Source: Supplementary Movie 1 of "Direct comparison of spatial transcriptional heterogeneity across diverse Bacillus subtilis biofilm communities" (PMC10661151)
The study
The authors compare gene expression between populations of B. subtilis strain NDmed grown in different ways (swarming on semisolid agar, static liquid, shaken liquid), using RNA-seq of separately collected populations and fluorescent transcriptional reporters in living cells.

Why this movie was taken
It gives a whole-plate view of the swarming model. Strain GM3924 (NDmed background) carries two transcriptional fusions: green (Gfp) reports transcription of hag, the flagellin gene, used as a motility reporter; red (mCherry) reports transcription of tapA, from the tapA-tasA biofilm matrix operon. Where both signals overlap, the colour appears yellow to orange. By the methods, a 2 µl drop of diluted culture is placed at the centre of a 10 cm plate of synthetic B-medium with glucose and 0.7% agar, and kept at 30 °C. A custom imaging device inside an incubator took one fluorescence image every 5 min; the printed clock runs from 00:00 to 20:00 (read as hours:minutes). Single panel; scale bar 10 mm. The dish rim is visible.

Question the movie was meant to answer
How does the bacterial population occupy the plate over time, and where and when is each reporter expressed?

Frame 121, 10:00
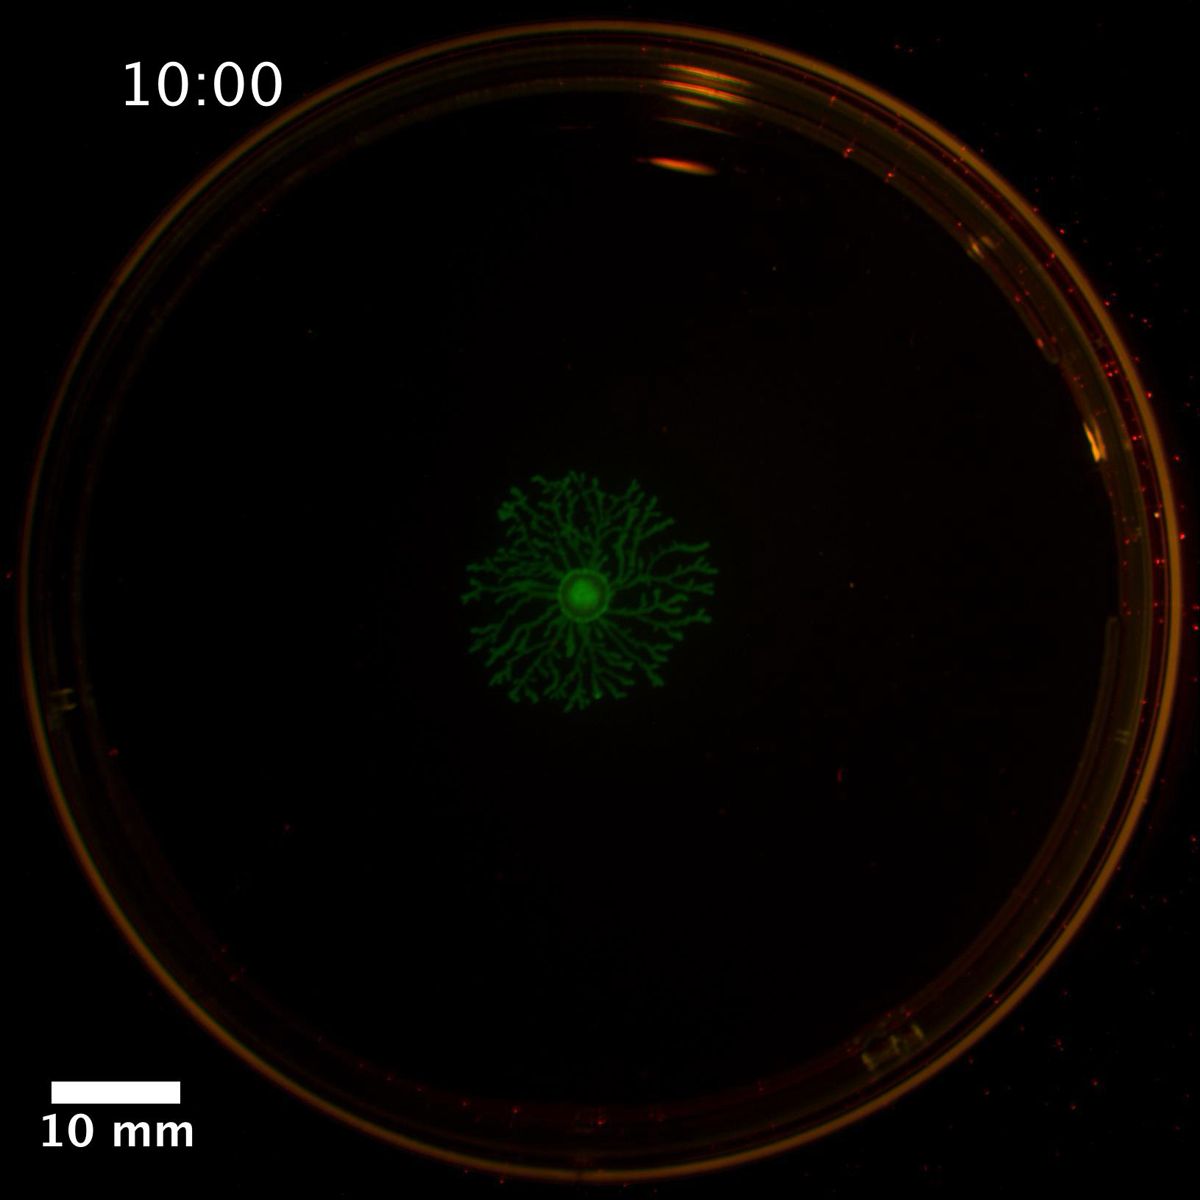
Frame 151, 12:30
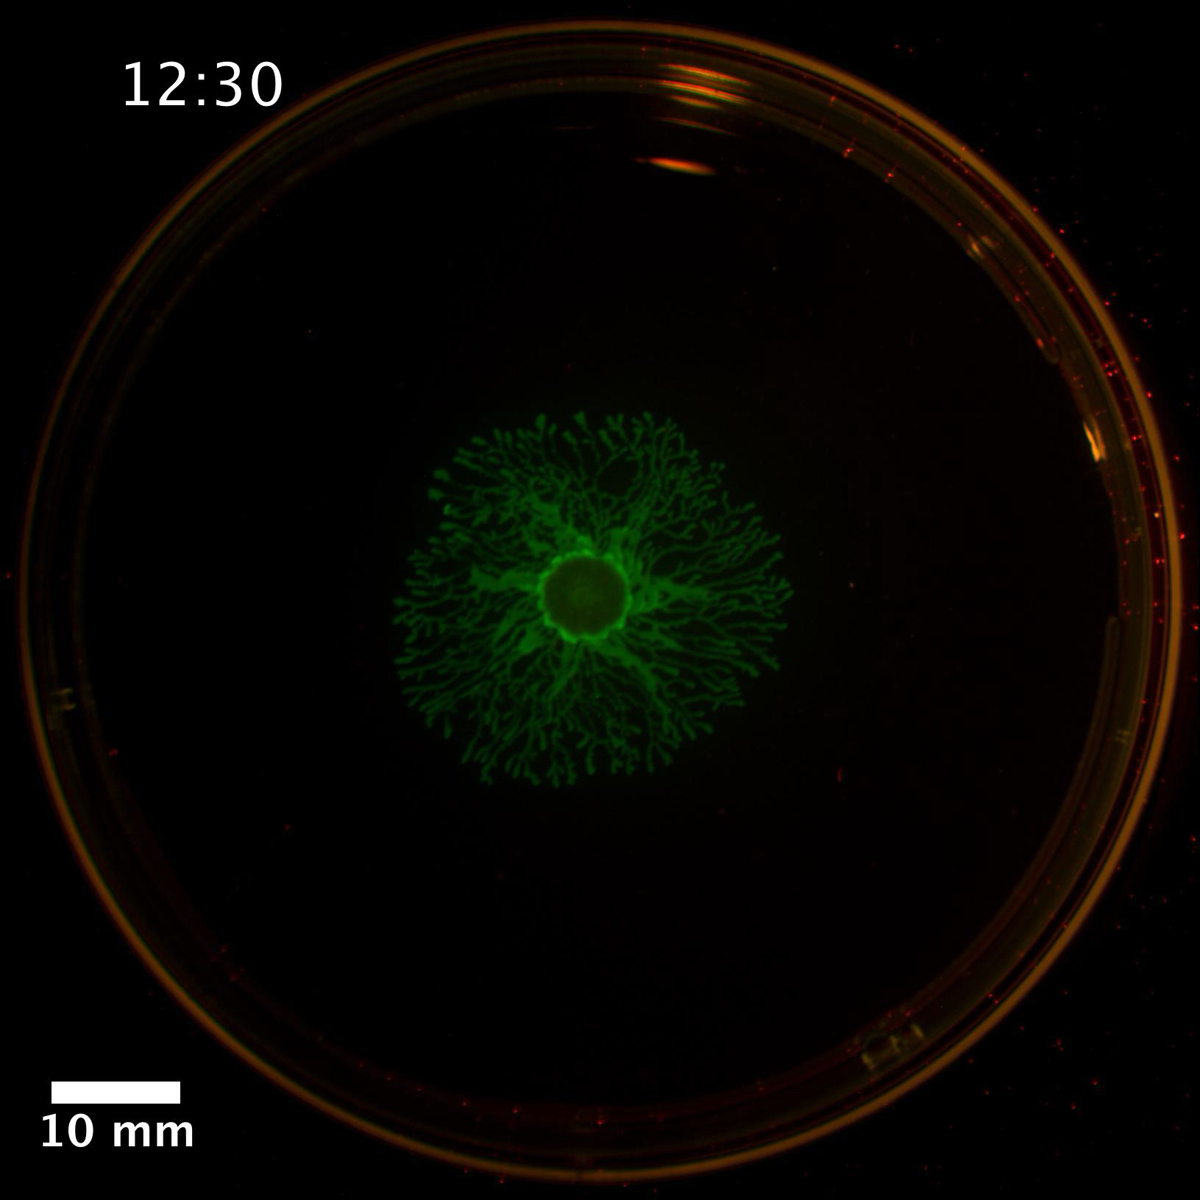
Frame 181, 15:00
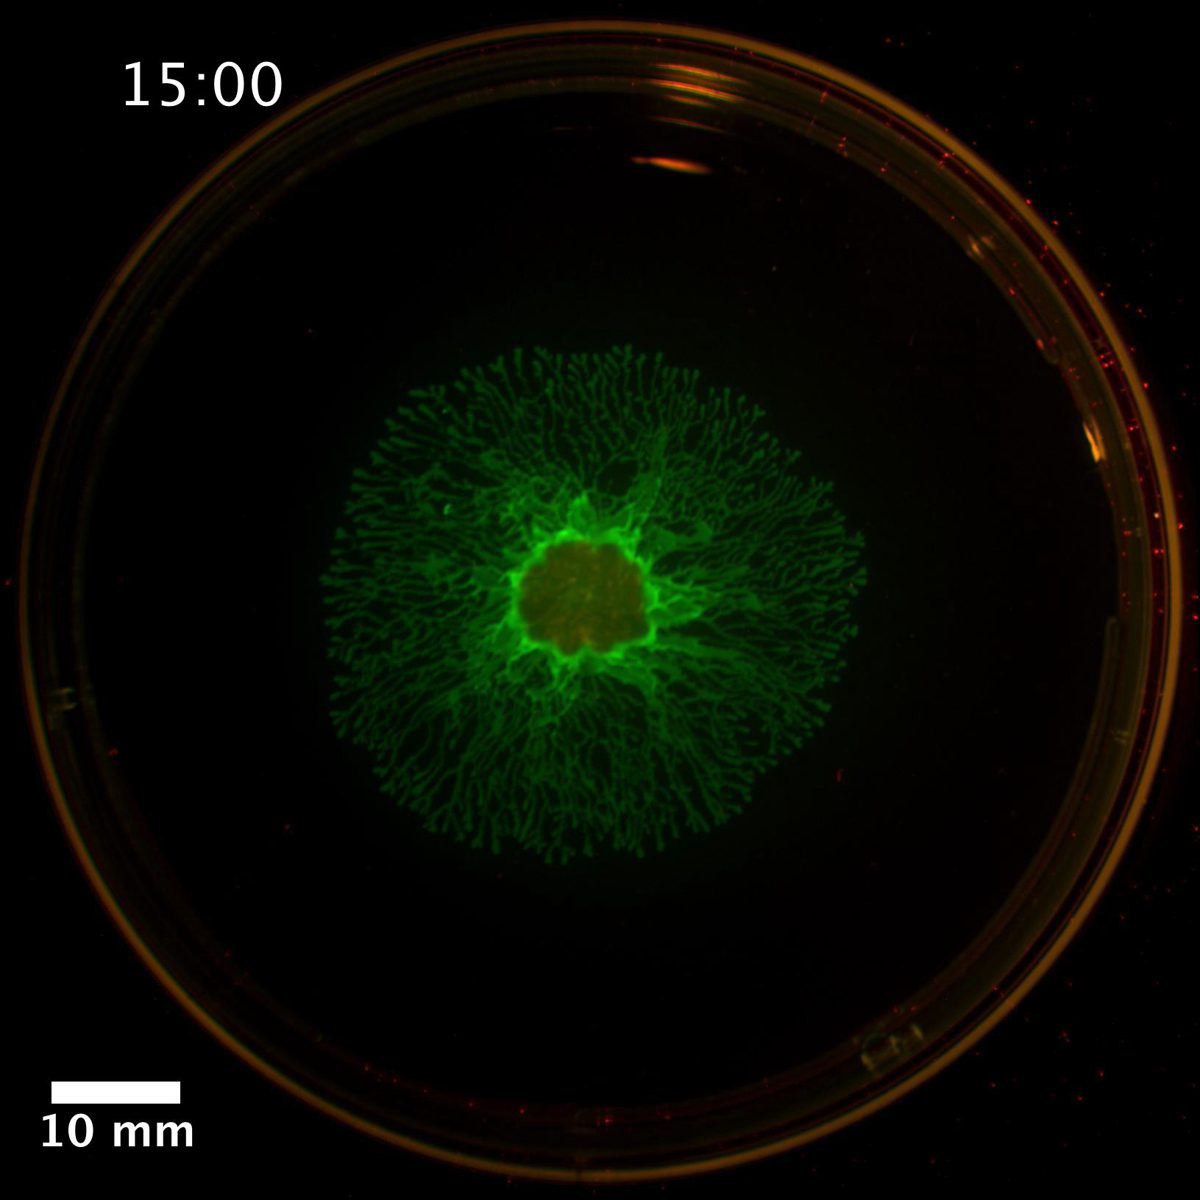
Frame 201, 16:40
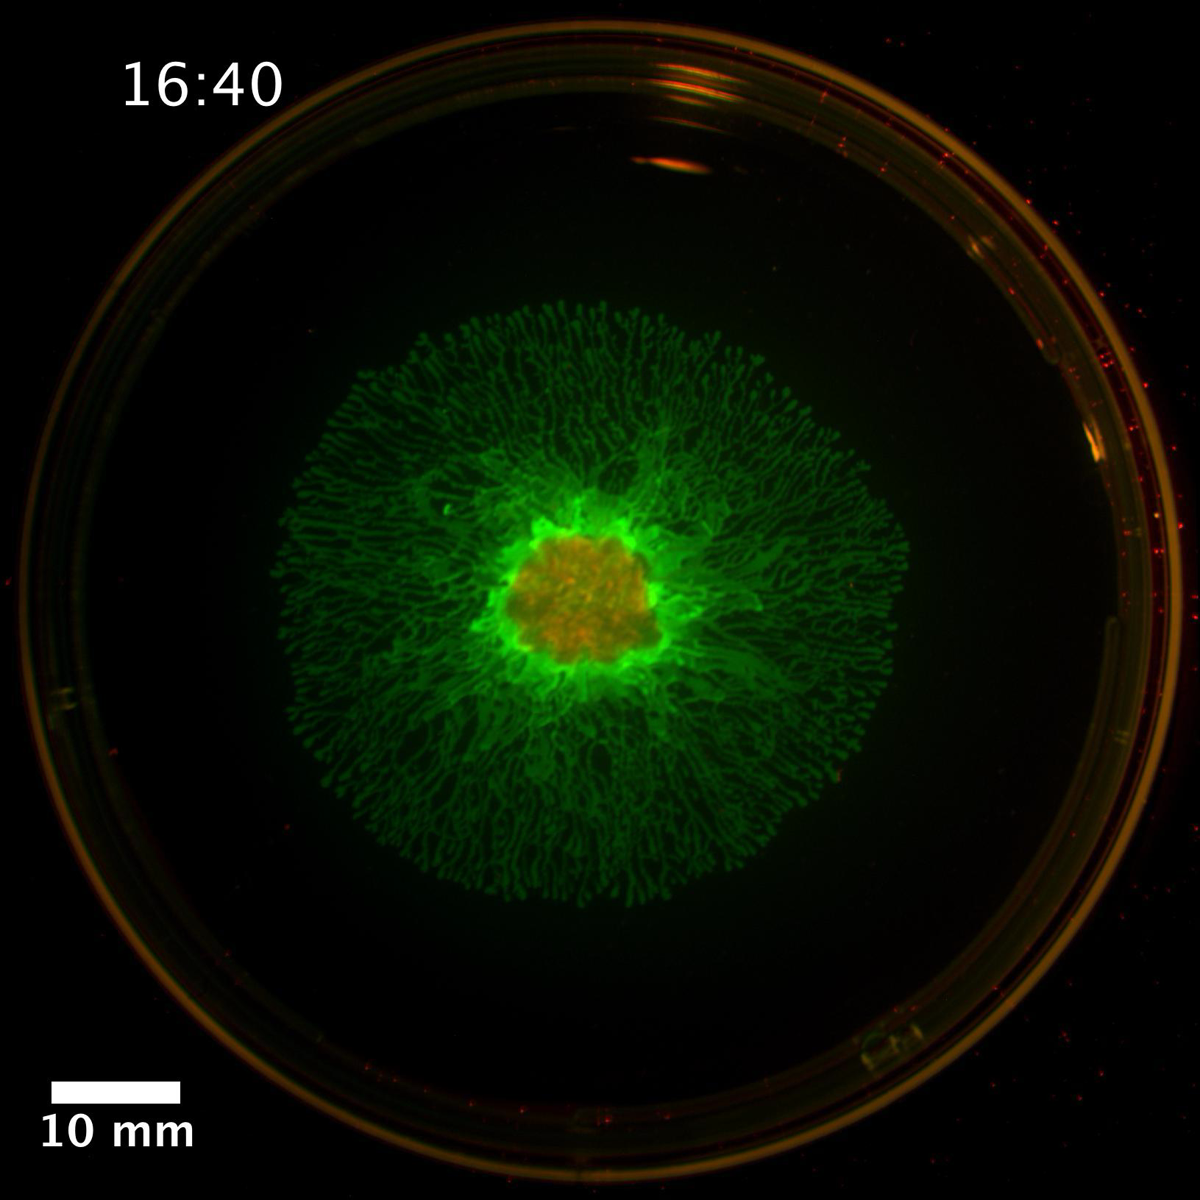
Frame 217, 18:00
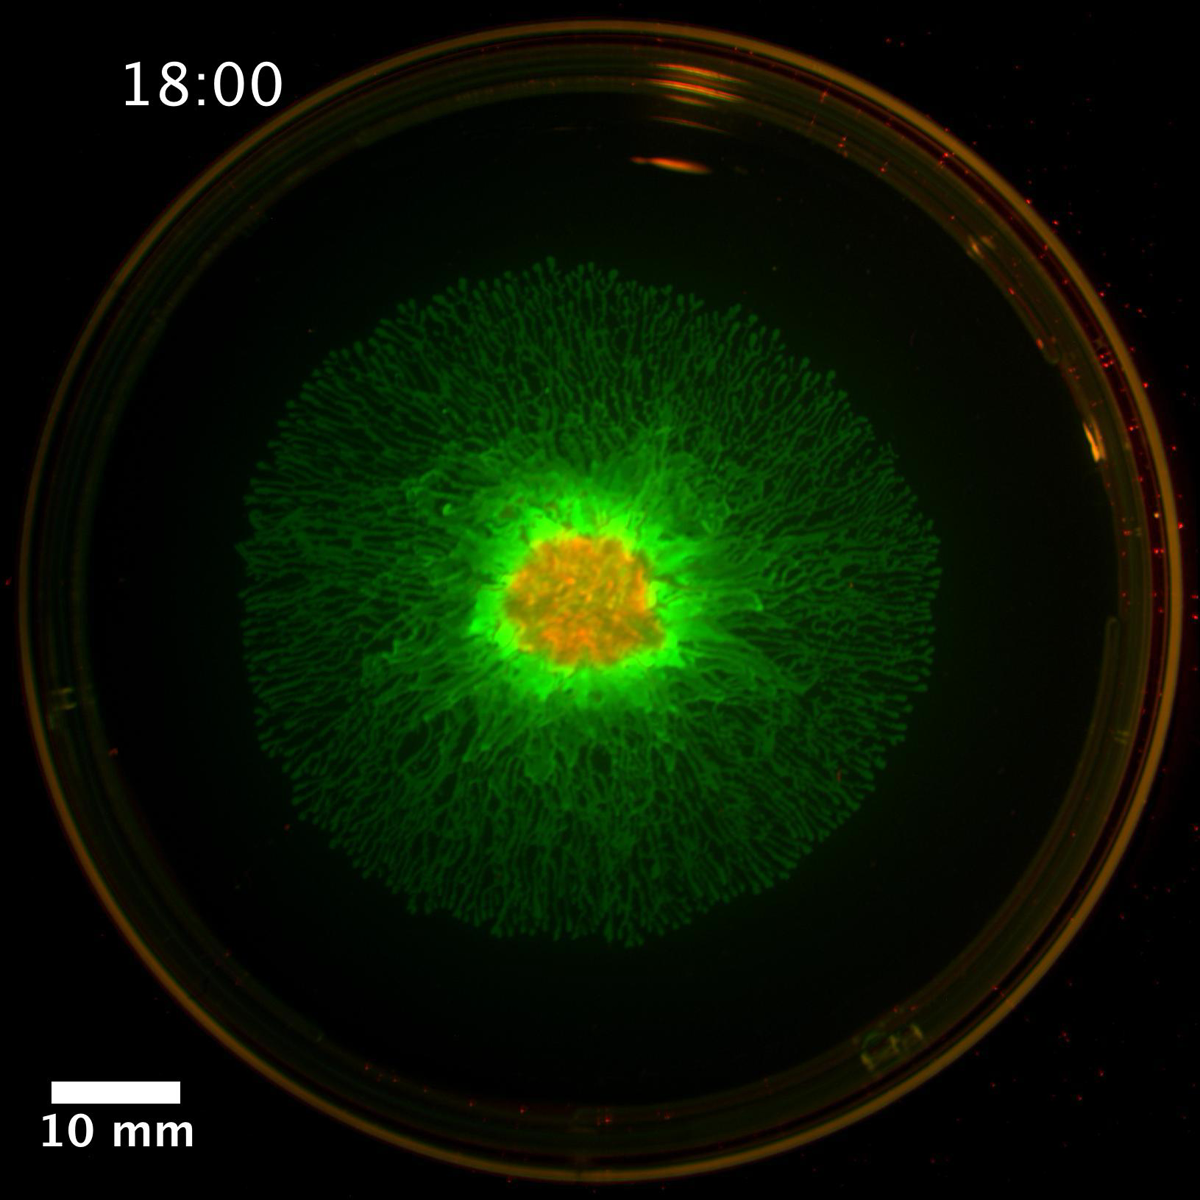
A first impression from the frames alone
The core border moves outward and leaves hag-dim ground behind a ridge of high hag signal, then nearly stops. Seen: from about 10:50-11:25 a narrow hag-bright ridge encloses a hag-dim interior. The ridge travels outward from roughly 4 to 11 mm in diameter, then slows sharply after about 16:40. Ground that lay under the bright ridge therefore becomes dim within an hour or so. Inference: a stable Gfp should not vanish from a fixed place that fast simply because hag transcription stops. This argues that cells are physically pushed or migrate outward with the ridge, or that Gfp is lost, quenched or hidden in the core (acid, low oxygen, an overlying layer). The ridge forms before the clear tapA rise at about 12:40, so strong matrix transcription is unlikely to create it. The notes offer pushing or programme switching; Gfp stability makes switching alone harder to accept. Osmotic or growth-driven sliding of a dense colony under its own swarm is one possibility.

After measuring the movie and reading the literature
Swarm core flows outward, then stops inside first
In the one plate filmed closely enough to follow, the dense core of a Bacillus subtilis swarm flows outward for about three hours, carrying much of its bright motility-reporter rim with it, and then stops moving from the centre outward; the main movie's plate fits this but cannot prove it.

A swarm of B. subtilis sends thin dendrites over the plate while its founding spot thickens into a core. The first reader saw a hag-bright ridge travel out from the core, leave dimmer ground and nearly stop, and argued that stable Gfp cannot vanish so fast in place.

What could not be tested comes first: there is one plate at tracking resolution, no constitutive reporter, photoconversion, height map or mutant, and the main movie's own tracer test was inconclusive.

The observation holds. The ridge grows from 3.6 to 12.5 mm across at up to about 0.8 mm/h and nearly stops after about 16:45, slowing gradually from about 13:40. Ground it crosses loses 43-54% of its green at 5 of 5 radii.

Movies 2 and 3 show a second plate closely. There brightfield and Gfp texture flow outward together (r=0.94), with speed rising with distance (R2 0.95-1.00 brightfield, 0.82-0.95 Gfp; strain 0.20-0.28 per hour), while dendrites outside stay still. At 4 of 4 rim positions a moving parcel keeps or gains brightness while the ground it left dims. On this plate the rim is carried, and a switching wave through still cells is excluded as sole cause.

Several measurements limit this. Deeper parcels did dim, 3 of 3. From frame 151 the ridge outran the tracers by 19-27%, so new rim is also added in front. Before frame 121 the interior did not flow out, so the first advance is edge growth. In the main movie texture just behind the border moves out, but nearer the centre it moves less than uniform stretching predicts, and after frame 151 it could be still. The founder centre there dims without being crossed at all.

Movement stops at the centre first (frame 163) and furthest out last (187-196). Red tapA signal appears later at 14 of 14 positions, cleanly resolved at 9. mCherry delay means that this is an order of signals, and faint early red in the main plate's core does not support it.

The cause is untested: growth is likely, since the areal doubling is of the order of a printed 110 min generation time, but swelling may add. The source passages read mention outward multilayer spread and tapA timing, not the flow or stop; Supplementary Fig. 14 was not opened. Outward tissue flow is known in colony biofilms, slower than the edge. What remains new is one case: stretching of a swarm's core that carries its rim and stops inside first.

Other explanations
(1) Switching wave through still cells. Movie 3 plate: against, 4 of 4 rim parcels move and keep brightness; as sole cause 0.03. Main plate: not excluded by the weak tracer test; 0.15. Some switching, thinning or dilution does occur: 3 of 3 deeper parcels dimmed 21-35%.
(2) Quenching, acid, low oxygen or masking. pH and oxygen untested. As main cause of the ridge trail 0.05; as contributor to founder-centre dimming 0.4: its steepest fall (5-8% per 5 min) exceeds the roughly 4% per 5 min expected from dilution at the measured strain, though in Movie 3 the fall at x=60 (109 to 82 in 40 min) is about what dilution would give.
(3) Edge growth or front addition. For: early ridge advance precedes interior outflow; ridge 19-27% faster than tracers in 2 of 5 intervals. A real partial contributor; as main cause of the advance 0.15.
(4) Swimming of rim cells through a still core. Against: brightfield texture deep inside moves too (one plate). 0.05.
(5) Osmotic or matrix swelling as driver. For: areal doubling faster than the printed generation time. Flow precedes visible tapA in Movie 3, but epsA-O was not imaged. 0.25.
(6) Drift, focus or scaling. Static dendrites about 0; jumps only at frames 198 and 203. 0.01 for the flow; a real limit on the late red timings.
(7) Matrix expression causes the stop. mCherry delay and detection limit can hide it. Open, 0.4.

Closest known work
Nearest opened: PMC9486643 (sections 2.5-2.6 in part). NCIB 3610 colony biofilms: tracked biomass features move outward at 0.87 um/min at the air side against edge expansion of 4.25 um/min; edge growth held responsible; no coordinated motion in matrix mutants. Same: tracked outward flow of tissue. Left as new: in one swarm mother colony, velocity rising linearly to near the border, rim parcels carried with their hag-Gfp, and an inside-first stop before visible tapA.
PMC5296600 (opened in part): same dendritic medium; multilayering spreads from the base, growth shuts down in dendrite bases; no core flow in the passages read.
PMC6491038 (opened in part): two-phase model of swarms and biofilms, interior arrest, tapA-active rim in biofilms; not this flow measurement.
PMC10686836 (opened in part): swarm transcriptomes; matrix genes start at the centre and spread out; motile cells migrate outward; not sheet flow.
PMC4613199 (opened in part): fluid vortices in a swarm film.
PMC8009408 (abstract only): growth gives a repulsion velocity field in colonies, the same kinematics in principle.
PMC9200279, PMC7963483 (abstracts only): swarm-to-biofilm transition.
Hamze 2011 on hag in swarms was seen only as a citation and was not available to read.

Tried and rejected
Against or weak: main-movie tracers are inconclusive (an earlier version, a check, was biased by the ridge). My earlier reading quoted r=26-44 px as inside the border; r=38-44 straddles or lies outside the ridge at frame 146, so only r=26-32 counts. Deep parcels dim in 3 of 3 cases. Ridge outruns tracers in 2 of 5 intervals. Interior texture moves inward before frame 121. Gfp velocity fits are less linear than brightfield (0.82-0.95). Main-movie core red goes from about 8 to 17 between frames 121 and 131 and stays there to 151, before the later rise, so freeze-then-red is not shown there. Static stripes in the core are clear only from about frame 165. Strain fits at frames 160-163 used a failed edge and were discarded; frame 124 (0.485/h) is a single surge, not relied on. Total green not used as a conservation test because height and display scaling are unknown. Rows r>=50 px of a check caught the dendrite front and were discarded.

